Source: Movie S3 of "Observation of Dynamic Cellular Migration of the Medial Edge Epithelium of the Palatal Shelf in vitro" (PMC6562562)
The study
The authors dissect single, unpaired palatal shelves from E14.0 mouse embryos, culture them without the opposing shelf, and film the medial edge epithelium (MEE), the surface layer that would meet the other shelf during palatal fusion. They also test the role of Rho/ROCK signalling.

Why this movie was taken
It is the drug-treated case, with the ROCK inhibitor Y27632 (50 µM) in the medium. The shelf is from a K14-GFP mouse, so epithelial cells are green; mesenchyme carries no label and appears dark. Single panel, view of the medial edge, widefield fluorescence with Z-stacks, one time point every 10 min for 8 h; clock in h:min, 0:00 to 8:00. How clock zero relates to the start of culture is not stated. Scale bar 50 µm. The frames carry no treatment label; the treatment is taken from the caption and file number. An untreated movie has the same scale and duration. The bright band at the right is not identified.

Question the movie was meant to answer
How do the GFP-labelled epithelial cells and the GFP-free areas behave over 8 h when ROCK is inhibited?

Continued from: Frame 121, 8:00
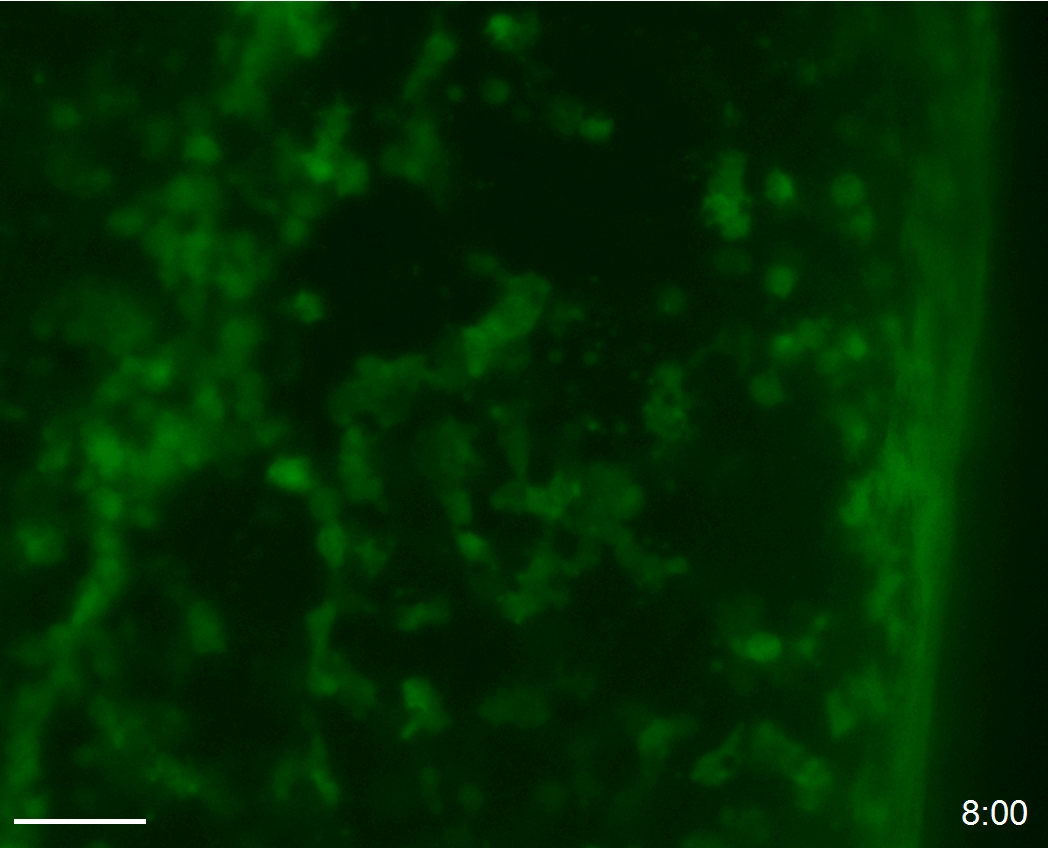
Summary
The medial edge epithelium covers the palatal shelf's mesenchyme and must clear for the palate to fuse. Single shelves have been seen to clear it without a partner (PMC7566916), so gaps that widen are normal. ROCK usually supports actomyosin tension; here it is inhibited. At 0:00 the K14-GFP cells already form a network around gaps, the largest 50–90 µm across. Through 4:00 cells only shuffle locally, shifting a median of 2–3 µm per hour; they condense, respread and thin or reinforce bridges while the large gaps keep their places. From about 4:30 bridges kink, bead and separate, and by 6:00 margins resolve into rounded cells and short chains. Some links form and small holes partly refill; most such repairs are brief, although the link between the two largest gaps strengthens until about 4:30. It parts between 7:00 and 7:20, a cleft isolates the central island from the denser sheet, and the joined gap reaches roughly 130–150 µm. The GFP-free share of the field rises from about 0.2 to nearly 0.4, mostly after 5:00. The streaked band, probably the shelf's curved rim, dims late.

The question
With the inhibitor present, epithelial cells keep moving and changing shape, and GFP-free areas persist, enlarge and finally merge: compare 0:00 and 4:00 with 6:00 and 8:00. The untreated movie shows what is unusual. There too gaps widen and cells round into beads, but from about 3:00 the epithelium moves apart toward both sides, its rim side by 13–27 µm per hour between 4:00 and 6:00, and one continuous bare lane holds nearly all the cleared area by 6:00. Here movement toward either side stays at or below about 5 µm per hour, and by 8:00 only about half of the cleared area lies in the largest gap, with islands left behind. ROCK inhibition thus probably weakens directed, collective retreat more than local motility. In paired shelves Y27632 likewise reduced oral displacement while some random movement continued (PMC4388528). One shelf of each kind, possibly at different stages, cannot prove the cause, and the untreated shelf also shifts and refocuses around 4:00–6:00. Mesenchyme is unlabelled, so its exposure is inferred.

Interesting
First, fragmentation and retreat come apart. Cells round and separate at about the same clock time in both shelves, but only the untreated epithelium gathers at the sides. Loosening of contacts may therefore be ROCK-independent, while pulling islands away needs contractility. Mice lacking epithelial myosin IIA similarly lose trails and islands as organised groups and fail to clear the seam (PMC9188751). The difference between the movies is clear; the mechanism is a guess. Several shelves per condition, inhibitor wash-out, and phospho-myosin and E-cadherin staining would test it.

Second, a rounded cell detaches inside the largest gap and vanishes between 5:50 and 6:00. It may have been extruded, died, or left the focal range. The disappearance is certain, its cause is not. A live caspase reporter with confocal stacks would separate these, and would also show how much of the falling GFP signal is cell loss, since bleaching and focus contribute.

Third, specks in one gap stay almost fixed for 5 h while neighbouring cells move, then creep up to about 10 µm by 8:00, mostly away from the band. Similar specks lie in the untreated shelf's bare lane. They may be retraction remnants on the exposed surface, suggesting that epithelium once covered this gap; their origin is a guess. Imaging from dissection with a membrane reporter, then staining for laminin and integrin, could test it.

